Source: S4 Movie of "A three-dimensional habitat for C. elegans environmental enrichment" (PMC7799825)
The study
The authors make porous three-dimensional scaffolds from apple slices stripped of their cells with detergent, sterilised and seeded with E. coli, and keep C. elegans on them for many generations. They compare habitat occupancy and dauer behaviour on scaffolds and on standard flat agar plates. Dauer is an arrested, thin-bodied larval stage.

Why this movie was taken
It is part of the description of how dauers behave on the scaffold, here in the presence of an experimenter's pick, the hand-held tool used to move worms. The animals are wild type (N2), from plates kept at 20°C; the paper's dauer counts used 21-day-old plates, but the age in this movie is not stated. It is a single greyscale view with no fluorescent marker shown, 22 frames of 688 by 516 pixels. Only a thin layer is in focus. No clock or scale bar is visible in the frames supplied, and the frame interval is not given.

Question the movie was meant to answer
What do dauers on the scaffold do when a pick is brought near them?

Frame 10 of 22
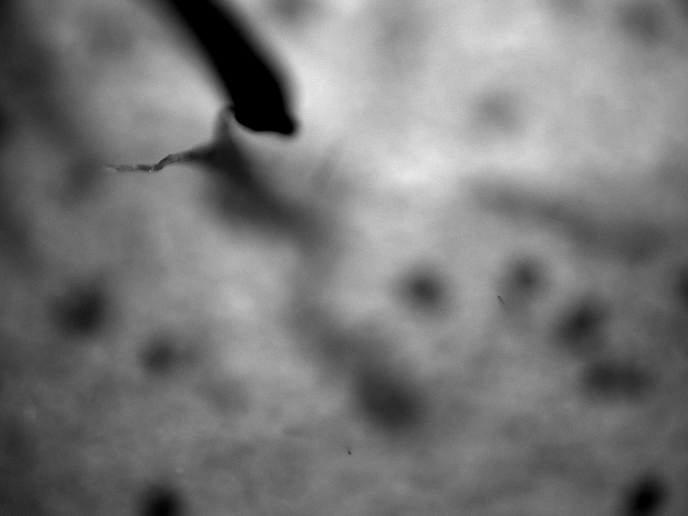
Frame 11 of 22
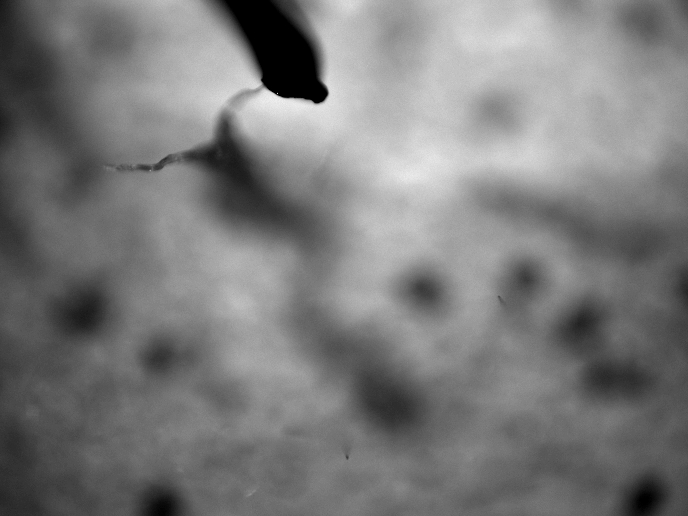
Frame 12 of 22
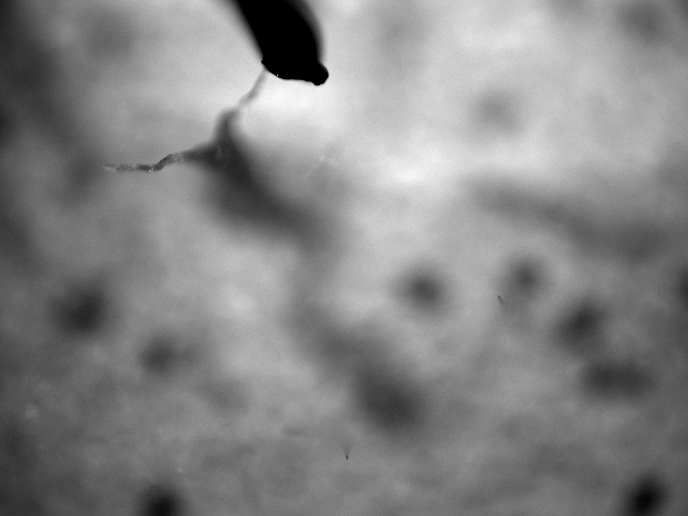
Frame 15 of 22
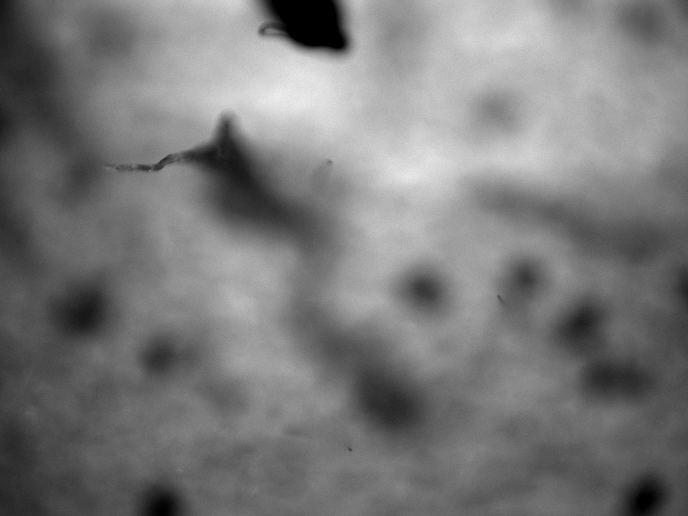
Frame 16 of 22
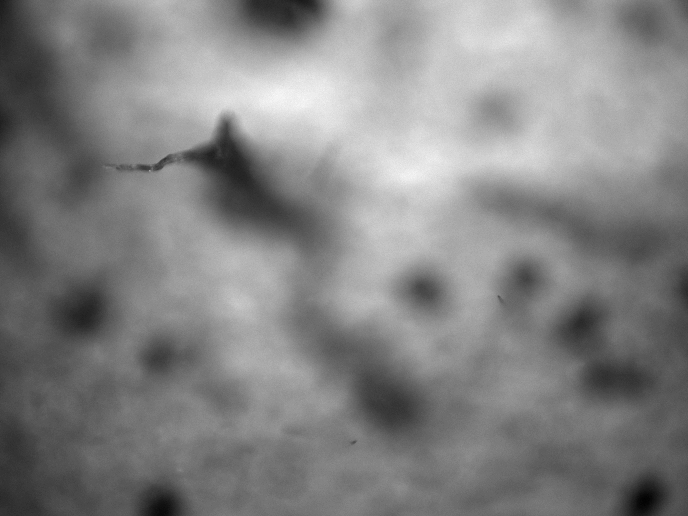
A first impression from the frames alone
The bridging dauer bends into a tight S without the gap closing. Seen: between consecutive frames the metal stays about as far from the peak. The body changes from a smooth pale arch to a sharp, mottled S with clearly more visible length, while the end at the metal stays put. A slack liquid bridge or passive thread should not gain length or buckle strongly when its ends have not come closer. Inference: the larva fed more body out of the perch, or crawled off it, by muscle-driven bending while held at the metal. This could be an active change of grip from perch to carrier. Alternative: the perch end was released, and elastic recoil of the cuticle or capillary pull curled a passive body. Part of the length gain could also be tilt into the focal plane.

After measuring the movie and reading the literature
Worm caught between perch and pick bends sharply
In one event, a young worm stretched between its perch and a worm-moving tool goes from a smooth arch to a tight S and is off the perch by the next frame; the film cannot tell whether it wriggled by muscle, buckled passively or was changing its grip.

What this movie cannot settle comes first. Whether the larva moved by muscle needs live, paralysed and dead animals; whether it tilted needs a second view. Neither exists, there is one event, and the frame interval is unknown.

Dauers are the travelling stage of C. elegans: they stand on a high point, wave, and stick to what touches them. Here a pick touches a scaffold peak bearing standing larvae, and one is drawn into a bridge between peak and metal (frames 11-14) and carried off (frame 15).

The shape change is real, in 1 of 4 bridge frames. From frame 13 to 14 the pick outline moves about 2 px in each direction, yet the arch becomes an S. Traced length rises from 60 to 77-85 px, and arc over chord from 1.02-1.03 to 1.23-1.32. A faint body still crosses to the perch in frame 14, at 8-12% contrast against at most 1.3% in all 8 later frames. In frame 15 the gap is empty and a loop hangs on the metal.

Two supporting claims fail or weaken. The visible exit at the metal shifts about 8 px. The pick's edge blur changes between frames while the fixed left structure stays similarly sharp, so the true gap is unknown.

Length gain in a flat image is weak evidence of body being fed off the perch. One anchored S3 dauer, with no pick near, gains 28% or more in 4 of 20 consecutive frame pairs (rough skeleton lengths; visible). But that control covers length, not shape: by eye, 0 of 32 viewed frames of free dauers show such a tight S, and those animals are held at one end only. In frame 12 the rim was sharp while the bridge beside it was broad, which also stops a clean focus argument.

I therefore commit only weakly: live bending with tilt into focus, about 55%; passive buckling between two held ends, 25%; directed change of grip, 15%; something else, 5%. The pick moved a further 34 px up before frame 15, so pulling can explain release.

The source paper prints this very frame as Fig 2C and S2 Fig, calls it jumping, and notes dual adhesion. Only the arch-to-S detail is left as new, in one animal. A later paper describes C. elegans as unable to jump, and dauers are known to board flies and isopods. The detail is modest.

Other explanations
(1) Passive slack or buckling (about 0.25): the pick came nearer in depth, or the perch end partly slipped, and a stiff body held at two ends folded. For: pick edge blur changes across 12, 13, 14; exit shifts; a two-end constraint could explain why free dauers lack this S (0 of 32). Against: projected chord rises slightly, 58 to 63-64 px; direction of depth change unknown. (2) Directed change of grip (about 0.15): the larva feeds itself off the perch. For: body reaches perch in 14, gone from perch in 15; the S is not matched in free dauers. Against: the pick moved a further 34 px up and 13 px right between 14 and 15, so pulling explains release equally; 1 event. (3) Liquid thread, debris, two entangled larvae or a splice (about 0.05). Against: mottled, sharp-edged body in 14, loop in 15, unchanged scene. For two larvae: Fig 2B marks this peak as a two-animal group.

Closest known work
Nearest: PMC7799825, the source (opened). Same: this exact frame and dual adhesion to pick and scaffold. Left as new: only the one-frame arch-to-S change and its order before release, n = 1, cause untested. PMC12557510 (passages read): charged bodies pull standing nematodes off without active jumping; describes C. elegans as unable to jump, citing Chiba 2023 (not opened). Differs: movement across a gap, not a bridge in contact. PMC10556881 (passages read): transfer to flies on the order of seconds; dauers wave in three-dimensional spirals and loops; no bridging kinematics. PMC5561207 (passages read): dauers readily attach to isopods; no release mechanics in the passages read. PMC8329732 (opened): millisecond jumps in Steinernema, a different behaviour. PMC10393159 (passages read): scoring of nictation and tail waving; no bridging in the passages read.

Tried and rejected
Reading body over the perch below y 120 in frame 14: rejected, since bridge-free frames 15 and 19 give similar or larger darkening at most positions. Phase-correlation of pick motion failed on a software argument; outline overlap used instead, and the frame 13 lump could bias it slightly. Depth from blur: not attempted, with no calibration and unknown sign of defocus. Curvature of free dauers in S2 and S3 was judged by eye, not traced, so the 0 of 32 count is visual. Frame interval and scale not recovered. Searches for leaping, towering and capillary detachment gave no closer bridge-to-S description, but the search covers only titles and abstracts of open papers.

